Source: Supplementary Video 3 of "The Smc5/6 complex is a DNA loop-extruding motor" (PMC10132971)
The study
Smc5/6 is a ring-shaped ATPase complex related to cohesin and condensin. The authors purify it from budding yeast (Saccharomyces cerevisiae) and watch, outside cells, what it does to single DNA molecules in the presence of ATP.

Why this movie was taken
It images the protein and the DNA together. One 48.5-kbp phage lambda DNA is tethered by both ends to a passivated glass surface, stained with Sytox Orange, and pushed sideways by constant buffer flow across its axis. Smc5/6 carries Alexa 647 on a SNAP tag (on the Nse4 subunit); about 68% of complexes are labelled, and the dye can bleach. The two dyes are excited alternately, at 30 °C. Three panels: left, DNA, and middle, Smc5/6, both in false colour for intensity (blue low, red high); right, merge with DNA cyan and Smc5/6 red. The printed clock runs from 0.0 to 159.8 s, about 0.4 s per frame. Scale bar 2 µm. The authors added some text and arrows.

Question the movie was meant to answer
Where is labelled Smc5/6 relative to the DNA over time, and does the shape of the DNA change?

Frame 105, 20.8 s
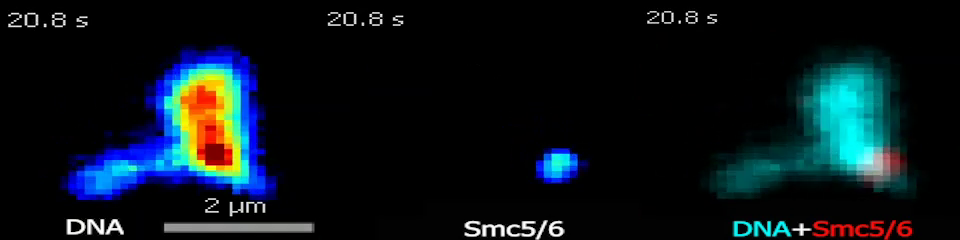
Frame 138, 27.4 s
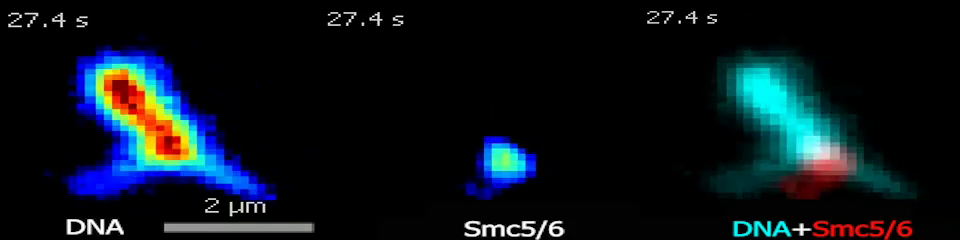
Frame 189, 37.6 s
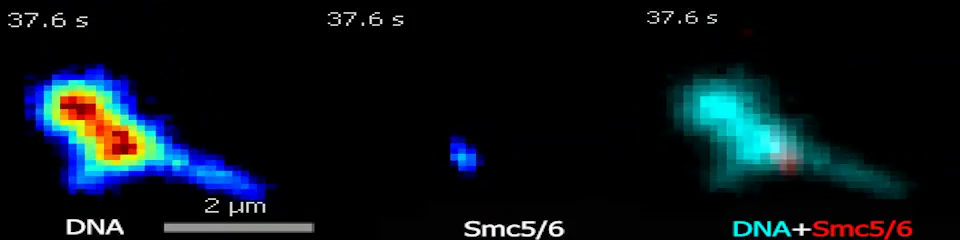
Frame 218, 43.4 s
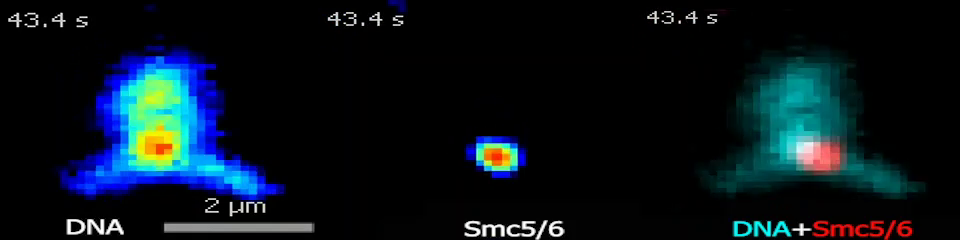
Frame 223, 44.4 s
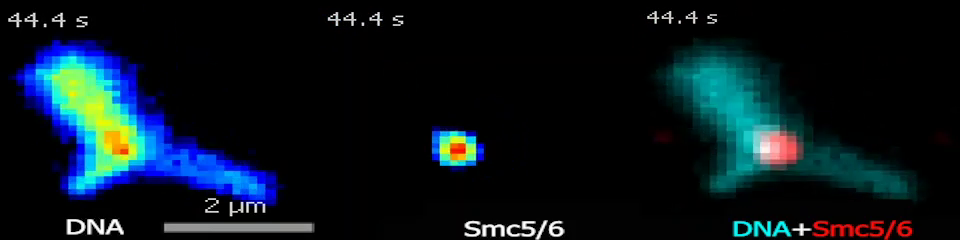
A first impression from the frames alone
The loop base travels one way while Nse4 is dim, then reverses and stays more local after Nse4 doubles in brightness. Seen: from about 22 to 40 s, with Nse4 mostly at half its earlier level or less, the foot and label drift about 1.5 µm, mainly in one direction. At 39.4 s Nse4 abruptly doubles. Within a few seconds the foot reverses, and later excursions are only about 0.5 µm. Established: the same study reports that Smc5/6 pairs extrude loops while single complexes translocate unidirectionally. Inference: one active complex may have walked along the DNA with the captured loop until a partner joined and ended the directional run. This is one molecule and one step. A third of complexes are dark, and the reversal could simply come from the near limb running out of slack.

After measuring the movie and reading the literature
Loop foot drifts while its label is dim
In one DNA molecule the base of the loop slid about 1.4 micrometres one way while its protein label was dim, but most of the slide was over several seconds before the label brightened, so there is no good evidence that a second motor arrived and stopped it.

Smc5/6 pairs reel DNA into loops; single complexes walk along DNA. The first reader asked whether one complex walked with a finished loop until a partner arrived. What is decided here concerns one drift and one brightness rise in one molecule. No force, washout or two-colour test is possible from the movie, so causes remain untested.

Both signals are real. The label at the foot falls to about half at 21.6 s and recovers at 39.4 s; its dimness does not depend on position. Meanwhile the foot slides about 1.4 um leftward, confirmed by tracking DNA alone.

The proposed link fails mainly on timing. The slide runs at 0.13 um/s at first and is flat within error from 33 s, by label and by DNA; a 6-s exponential fits better than steady walking. A steady 10-s run also occurs later under a bright label. Two measurements lean the other way: the foot shifts another 0.2-0.3 um leftward around the step, and movement over the whole dim phase is larger than afterwards (0.49 v 0.29 um per 5 s).

DNA content offers a simpler account. The right limb was nearly used up when the slide began; DNA passed from left to right with the loop near 35 kbp, until each limb held about 5-6 kbp. Sliding towards balanced tension would do this, but so would a motor changing the side it reels from, as described for cohesin. I cannot separate them.

The step is weak evidence for a partner. The bright label finally disappears in one step (1 of 1). In Supplementary Video 4 a one-dye signal rises threefold before vanishing in one step. Against this, in Fig. 3f a doubling does mark a real arrival. Dye recovery is favoured; exchange of a complex is not excluded.

In the other labelled-loop movies 0 of 2 show a brightness rise ending a run, but neither has a sharp rise on a finished loop. Wandering of finished loops appears in 3 of 3 measured.

The paper already shows the motion: Fig. 2a is this molecule, with arrows right, left and right, and the text says halted loops move in either direction, shown as diffusion in Extended Data Fig. 2c,d. The 39.4-s rise is unreported in what I read, but means little alone.

Verdict: drift and brightening are both real; that a recruited partner stopped the drift is not supported (about 5%).

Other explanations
1. One active complex carries the loop until a partner joins (first reader); about 0.05. For: brightness doubles; single complexes translocate (Fig. 3b-d); dim-phase movement is larger. Against: nearly all the drift was over by 33 s; a 10-s directional run occurs while bright; the bright level goes in one step; at its fastest the drift moved about 6-7 kbp in about 8 s, under 1 kbp/s against 1.5+/-0.2 kbp/s for singles.

2. A labelled complex arrived or was exchanged at 39.4 s without governing movement; about 0.2. For: Fig. 3f shows a doubling that is a real arrival; two dark frames precede the rise; free labelled protein passes. Against: one-step loss. No newcomer is visible approaching in frames 194-198, but 0.2-s frames could miss it. Not excluded.

3. Motor-driven redistribution: the complex reels in left DNA while right DNA slips out, or changes the side it reels from; about 0.4 as the cause of the slide, against about 0.45 for passive tension-driven sliding. Constant loop size fits both, and cohesin is described as changing sides repeatedly (PMC10132984). Neither needs the brightness step.

4. Dimming from height, focus or blur: under 0.05; no dependence on foot position and abrupt edges.

5. Splice or repeated frames at 39.4 s: under 0.01; 0 of 426 successive frame pairs are duplicates and the clock is continuous there.

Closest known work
PMC10132971 (source, opened). Same: halted loops move either way; this molecule's reversals are arrowed; singles translocate, pairs extrude; a partner joining a walking single starts a loop. Different: it does not claim that a single complex carries a finished loop or that a partner stops it.

PMC10132984 (cohesin and CTCF, passages opened), nearest other paper. Same: loop-extruding cohesin is said to reel first from one side, then the other, switching repeatedly; loops stop, reverse or shrink, depending on tension. Different: cohesin, mainly CTCF-triggered; nothing in those passages about dye steps or partner number setting the direction.

Abstract openings only: PMC7793625 (condensin symmetry, theory), PMC9122525 (tension and SMC translocation, simulation), PMC6538533 and PMC9916991 (Alexa-647-like and Cy5 dark states). A search for a dedicated paper on SMC direction switching did not find one.

Left as new: only the unreported 39.4-s label rise in this one molecule, which carries little meaning alone.

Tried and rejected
- Position-dependent brightness: rejected.
- Constant-speed walk: exponential preferred by 8-9 AICc units in 1-s blocks, by label and by DNA alone; my earlier 35-unit figure ignored frame-to-frame correlation.
- 'More mobile before the step': true for the whole dim phase (5-s r.m.s. 0.49 v 0.29 um), not for its late part, 28.6-39.3 s (0.18 v 0.29 um). At 2 s the late dim part was slightly more mobile (0.28 v 0.21 um).
- SV4: brightness about 3,900, then 600-1,900; slow drift in the one-label phase continues as brightness rises gradually.
- SV6: partner arrival raises brightness and starts a loop; after one bleaches, the base still moves back and forth. My first SV6 crop cut off the loop and was redone.
- SV1 (DNA only): about -1.1 um from 383 to 404 s and a return by 476 s, long after growth. Such large moves are uncommon: 15 of 484 overlapping 17-s windows exceed 0.9 um. Number of complexes unknown.
- After bleaching my tracker jumped to another spot on the left limb; the end was remeasured at the fixed foot.

